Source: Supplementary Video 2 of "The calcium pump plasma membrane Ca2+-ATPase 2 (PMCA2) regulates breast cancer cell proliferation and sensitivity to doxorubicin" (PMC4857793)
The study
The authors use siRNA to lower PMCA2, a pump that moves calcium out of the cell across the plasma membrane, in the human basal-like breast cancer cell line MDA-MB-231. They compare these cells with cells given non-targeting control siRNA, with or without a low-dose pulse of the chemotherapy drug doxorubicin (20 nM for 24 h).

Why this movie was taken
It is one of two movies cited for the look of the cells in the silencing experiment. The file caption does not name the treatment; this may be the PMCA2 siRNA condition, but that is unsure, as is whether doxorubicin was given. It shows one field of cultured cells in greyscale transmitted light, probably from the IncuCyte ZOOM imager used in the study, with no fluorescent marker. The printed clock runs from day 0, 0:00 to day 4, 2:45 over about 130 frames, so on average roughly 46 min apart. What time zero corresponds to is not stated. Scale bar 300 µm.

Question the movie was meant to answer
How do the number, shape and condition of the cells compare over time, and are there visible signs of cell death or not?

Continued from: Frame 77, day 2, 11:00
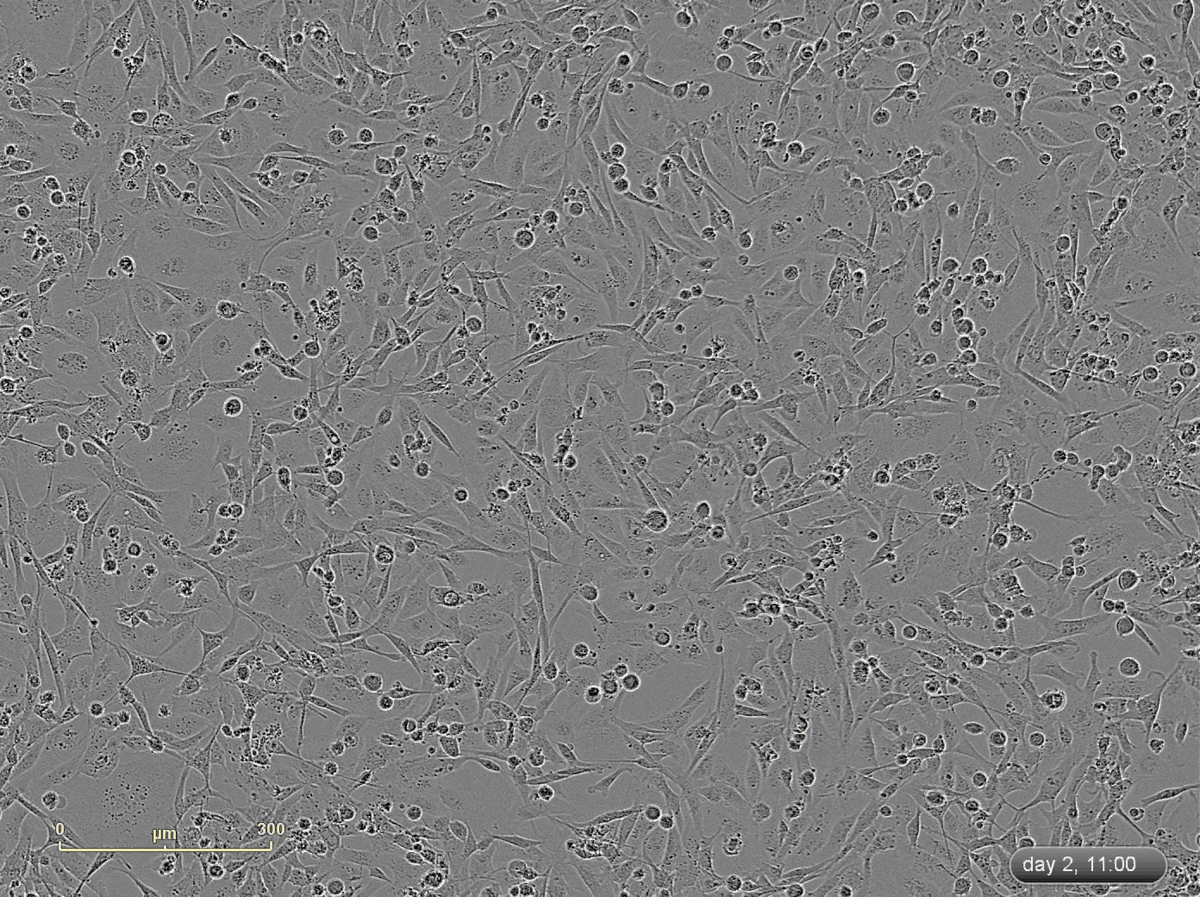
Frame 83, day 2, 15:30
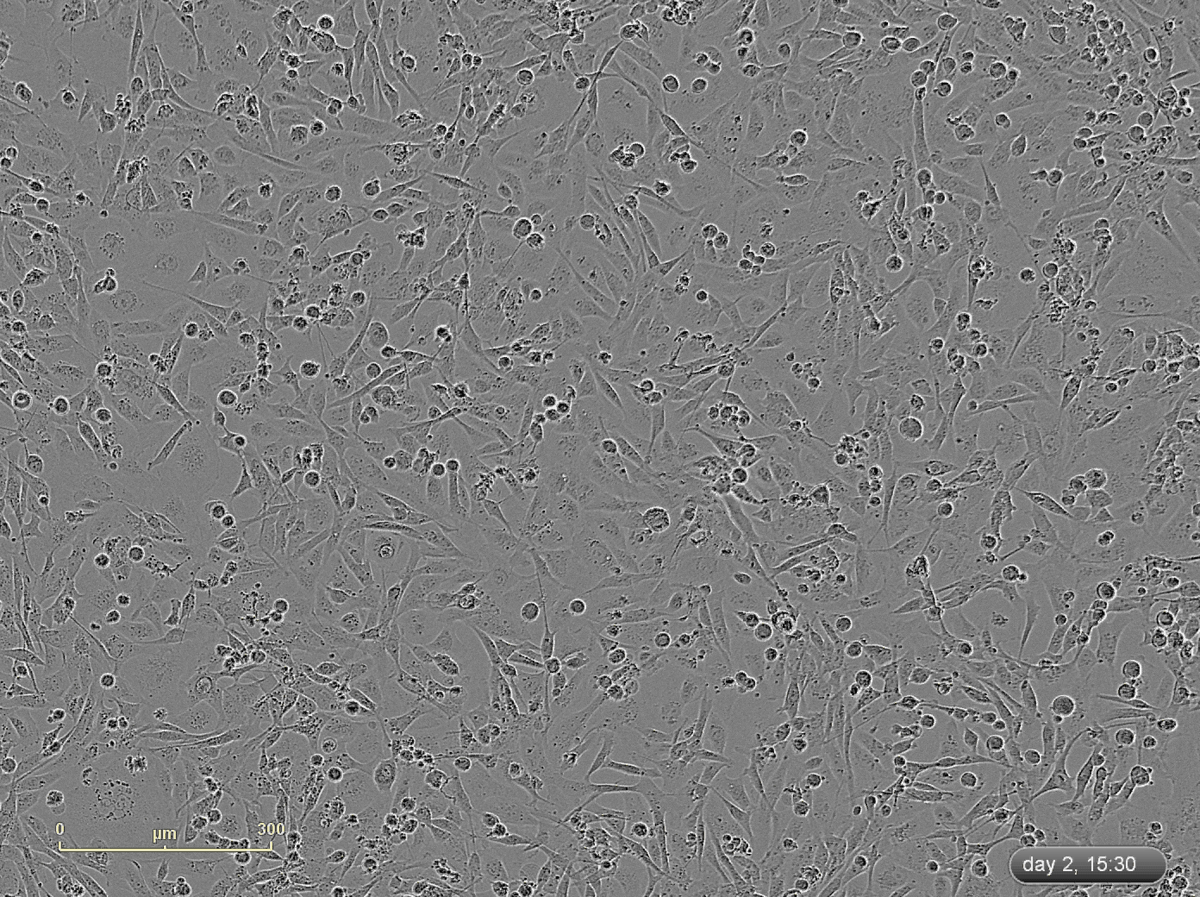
The population shows no net shift: most MDA-MB-231 cells stay spread, and neither coverage nor the number of clean round cells clearly changes.

Some very large round cells appear to start cleaving and then round up again as one. At the right, the dumbbell-like bodies seen at 11:00 are replaced at 11:45 by one large smooth sphere with a smaller round partner. The sphere stays single through 15:30, packed beside the partner, a smaller round body and a spread cell. Furrows that formed and relaxed would explain this and leave a multinucleate cell, although the bodies could be separate cells regrouping. At the lower right, another large sphere is followed at 14:00 by a tight cluster of five or six small round bodies on the same spot, with one sphere there again at 14:45. That resembles the first case, though a neighbour sliding in beside a dying cell could look the same.

Above that spot, a large round cell gains a round partner by 13:15. The partner was a flattened cell at 12:30 that rounded up, so it is a neighbour, not a daughter. Just right of and below centre, a large granular round cell stays rounded and undivided throughout these 4.5 hours, long for normal mitosis, which suggests mitotic delay or pre-death rounding.

The beaded clusters mostly persist, and the giant flat cell at the lower left remains attached.

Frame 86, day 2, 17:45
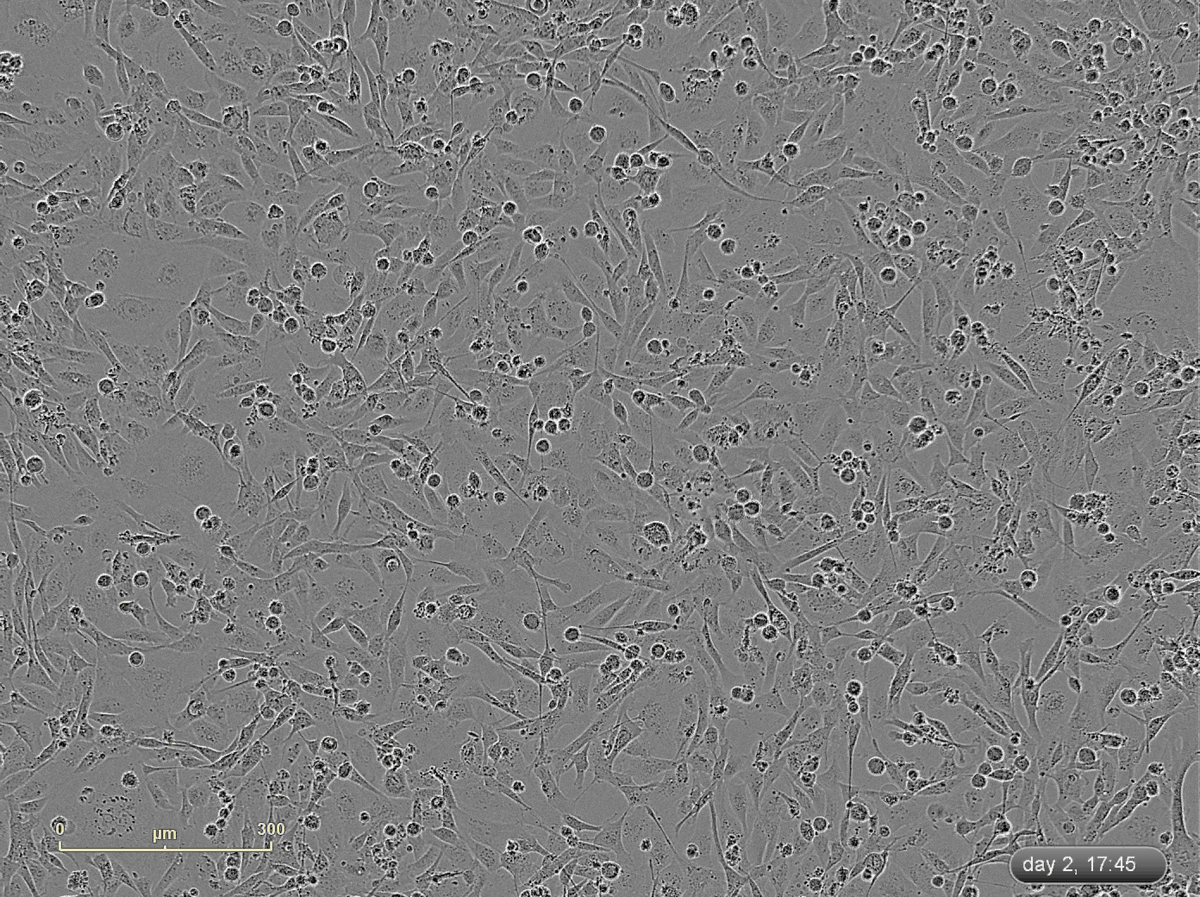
Rounded MDA-MB-231 cells are now taking different paths, and some can be followed. Toward the lower right, the very large round cell that stood on the spot of the 14:00 cluster flattens between 15:30 and 16:15 and remains a broad, granular, apparently single cell. It has therefore respread without leaving separate daughters, which suggests mitotic slippage or failed cytokinesis that would leave it polyploid, though it may never have entered mitosis.

Nearby round cells mostly fare worse. A compact one is replaced by a cluster of beads by 17:00, which is looser at 17:45, consistent with apoptotic fragmentation. The packed group at the right also deteriorates: a knobbly, granular body appears beside the large sphere at 16:15, roughly where a spread cell had been, and by 17:45 most of the group is lobed and granular. The sphere's earlier attempt at cleavage seems to have led to no respread daughters, and at least one neighbour is probably dying. Another large round cell turns knobbly and shrinks. New deaths are thus adding to lingering remnants.

The large granular round cell near the centre remains compact and undivided, though its outline is now slightly angular, and most spindle cells remain spread.

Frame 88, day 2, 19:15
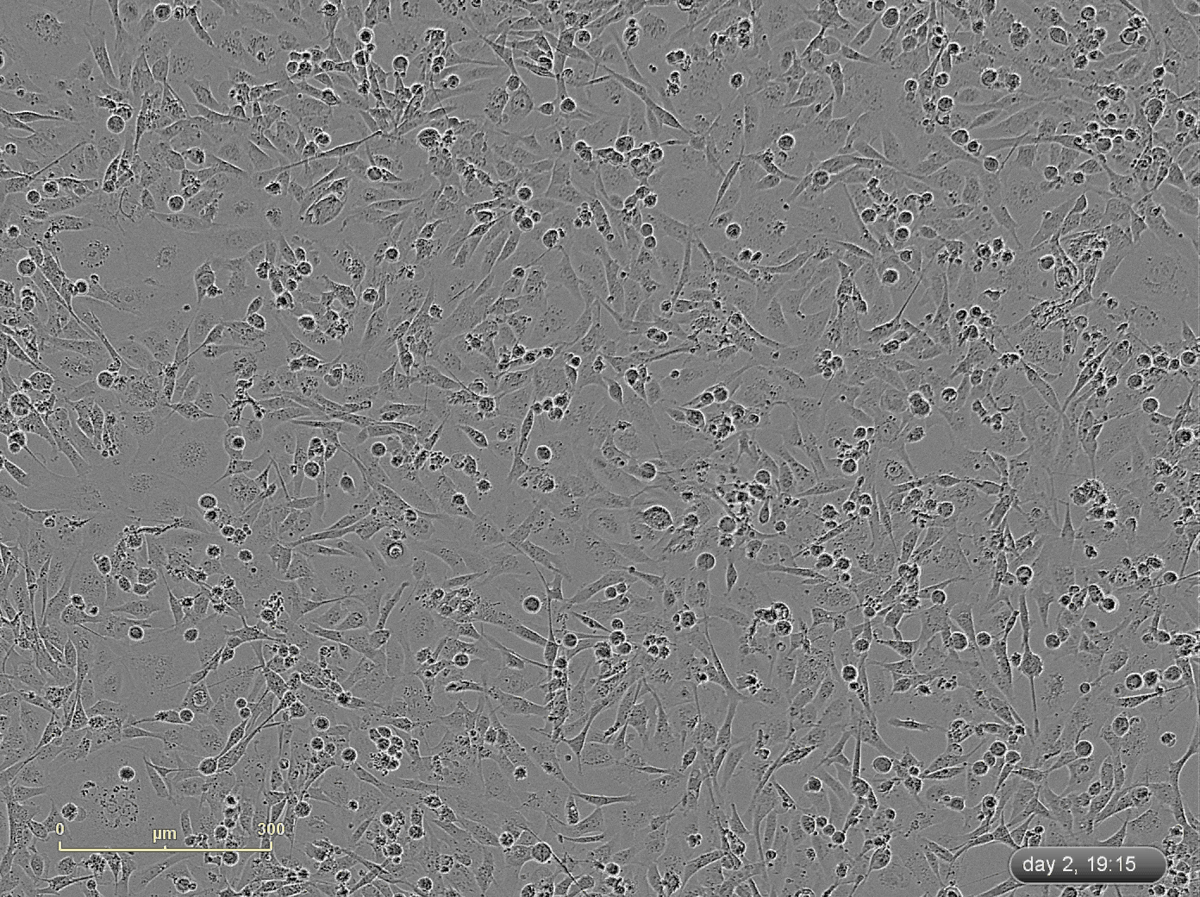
MDA-MB-231 cells keep rounding and dying one by one, with no culture-wide shift in 90 minutes. Toward the lower right, a tapered cell gathers its body into a granular near-sphere by 19:15 while keeping long, thin processes above and below. Cortical contraction has apparently outrun release of its adhesions; this could be mitotic entry or the start of death.

Close by, a short chain of rounded cells becomes a knobbly group with smaller bodies, probably blebbing, whereas two adjacent round cells stay smooth and rounded. The large cell that respread earlier remains flat, granular and undivided, which keeps slippage or failed cytokinesis plausible.

The long-rounded cell near the centre now looks more oval, so it may be starting to flatten, though one frame is not enough to say. Older lobed remnants persist, while most spindle cells and the giant cell at the lower left stay attached.

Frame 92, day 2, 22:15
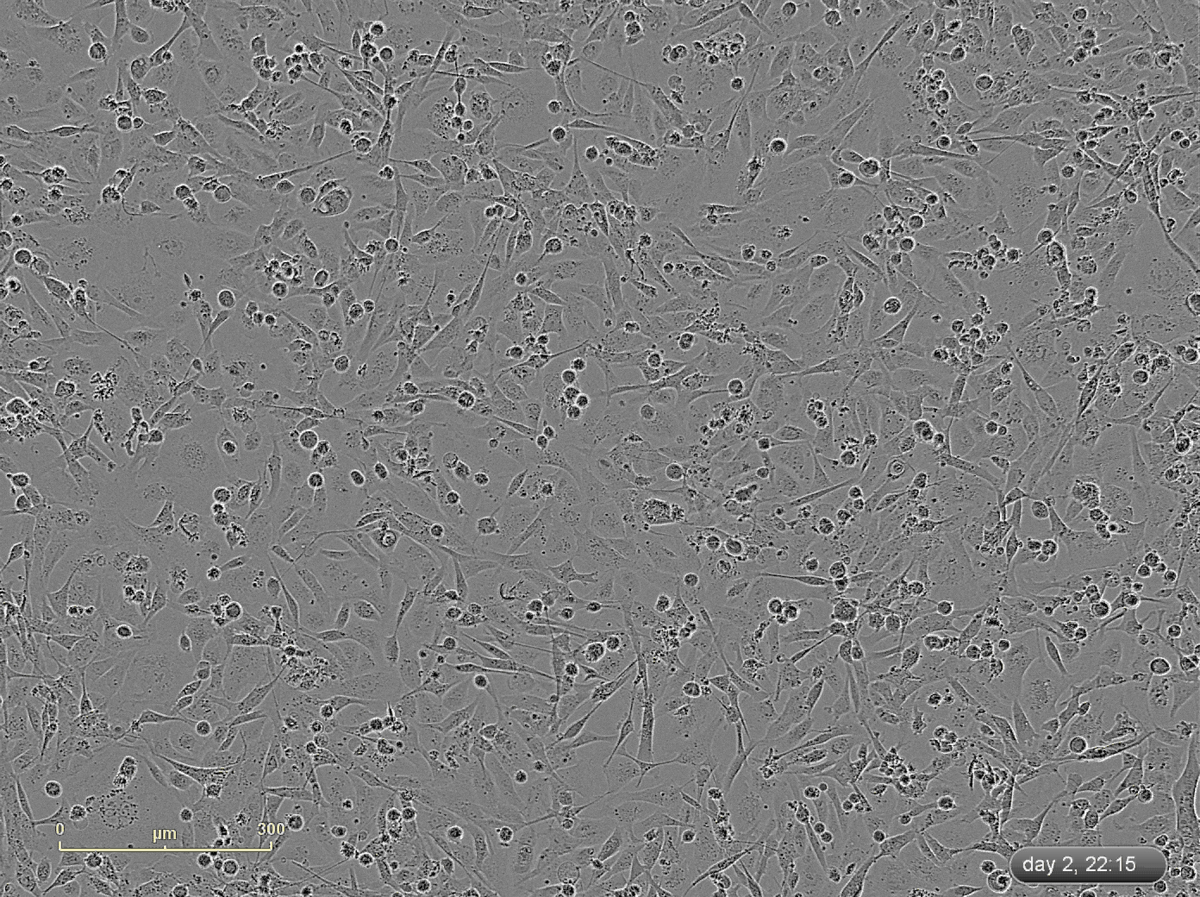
MDA-MB-231 cells keep dying locally, while most of the population stays spread and coverage does not clearly change. At the lower right, a packed group of smooth round cells, present at 20:00 and 20:45, turns knobbly by 21:30, and beaded, broken-looking bodies lie in the same neighbourhood at 22:15. That suits apoptotic blebbing within an hour or two. Because several neighbours are involved, they may be sister cells sharing inherited damage, though this is a guess.

The tapered cell noted earlier becomes more elongated again at 20:00 and is oval by 20:45, then cannot be followed reliably, so its rounding was not a committed step. Nearby, a large round cell remains rounded throughout, long for normal mitosis.

The long-rounded cell near the centre has lost its smooth, refractile rim and become a broader, coarsely granular body. It may be flattening without division, but breakdown is equally possible, so respreading is unproven. The flat cell that respread earlier and the giant cell at the lower left stay attached.

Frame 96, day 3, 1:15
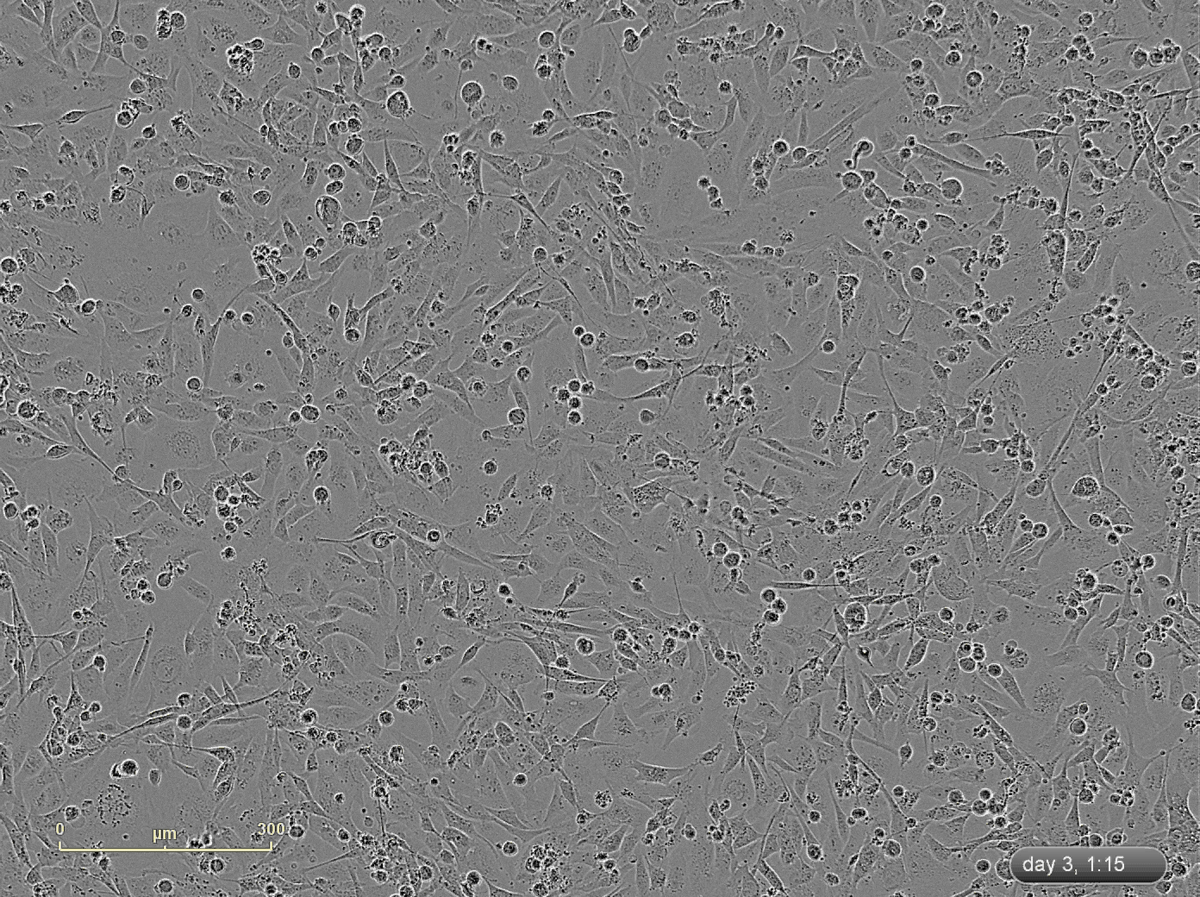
Some very large MDA-MB-231 cells are rounding up, while others around them stay flat or break up. Toward the lower right, two large, coarsely granular cells with uneven outlines become compact, smooth-rimmed spheres, one by about 23:45 and the other more gradually by 1:15. Cortical actomyosin tension could do this as a polyploid cell enters mitosis, or as a stressed cell loses adhesion before death; neither has divided. Their recovery of a smooth outline means earlier notes were too quick to read granular, lobed bodies as dying cells.

The beaded bodies noted at the lower right disperse by 23:00, so some remnants do clear, probably by drifting off or being pushed aside by neighbours. A nearby packed group of round cells stays rounded for at least 90 minutes without clear respreading. The giant flat cells there and at the lower left remain attached and undivided. Most spindle cells stay spread, with no culture-wide collapse or clear gain in coverage.

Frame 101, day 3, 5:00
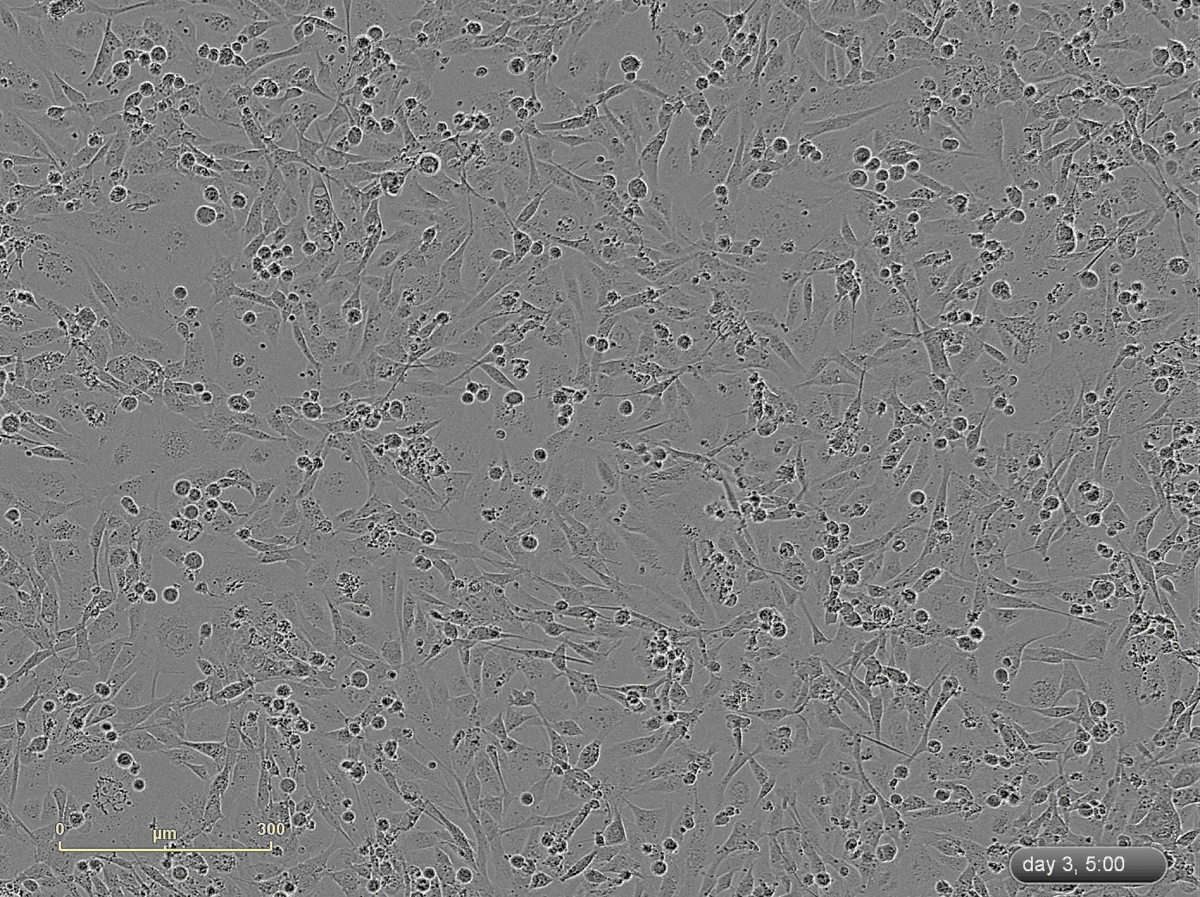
Very large MDA-MB-231 cells that rounded up are failing to divide cleanly, and cell breakdown continues one cell at a time. Toward the lower right, the two large spheres noted at 1:15 are still rimmed at 2:45. By 3:30 one is broader and knobbly, with a granular skirt beside it, and by 5:00 it is split into two or three lobes. The other is no longer a sphere at 3:30: several small round bodies and a coarsely granular mass lie around its place, and its fate cannot be followed further. Lobing after prolonged rounding fits abnormal, multipolar cleavage or apoptosis; only respreading would favour division.

A smaller round cell near the right side gives the clearest death: rounded for more than four hours and intact at 3:30, it is replaced by a loose field of beads at 4:15 that persists at 5:00. Fragmentation within 45 minutes suits apoptotic disassembly, and the long rounding beforehand is compatible with death after a stalled mitosis, with no marker to confirm either.

Toward the upper right, several smooth round cells sit together by 4:15, perhaps sisters or newly rounded neighbours. The giant flat cells and most spindle cells stay attached, and coverage does not clearly change.

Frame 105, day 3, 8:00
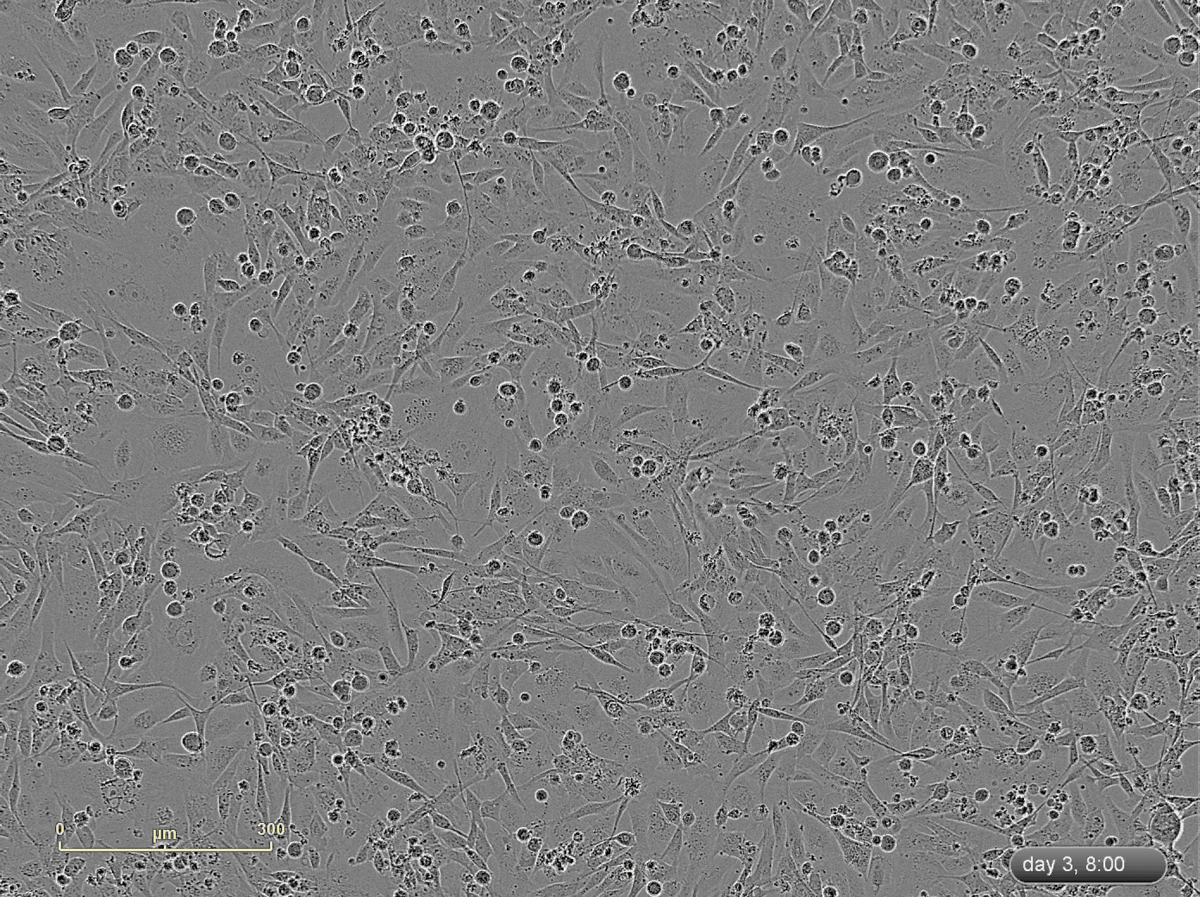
MDA-MB-231 cells are still dying one at a time, with several rounded groups breaking down while the total of clean round cells holds steady. Left of centre, a loose ring of mostly smooth round cells at 5:00 becomes a lobed, granular cluster by 8:00, consistent with apoptotic blebbing. The round cells noted at the upper right fare unevenly: two large ones remain smooth, while granular bodies now lie beside them. Toward the right, a large round cell is knobbly from 5:45 and still lobed at 8:00, showing that blebbing can last hours without dispersal.

One possible division stands out nearby: a small round cell is replaced by a tight pair at 7:15. The pair has not respread by 8:00, so splitting of a dying cell remains possible.

By 6:30, a very large cell at the lower right has a thick granular body and distinct margin, perhaps a polyploid cell partly retracting. Most spindle cells remain spread, with no clear change in coverage.

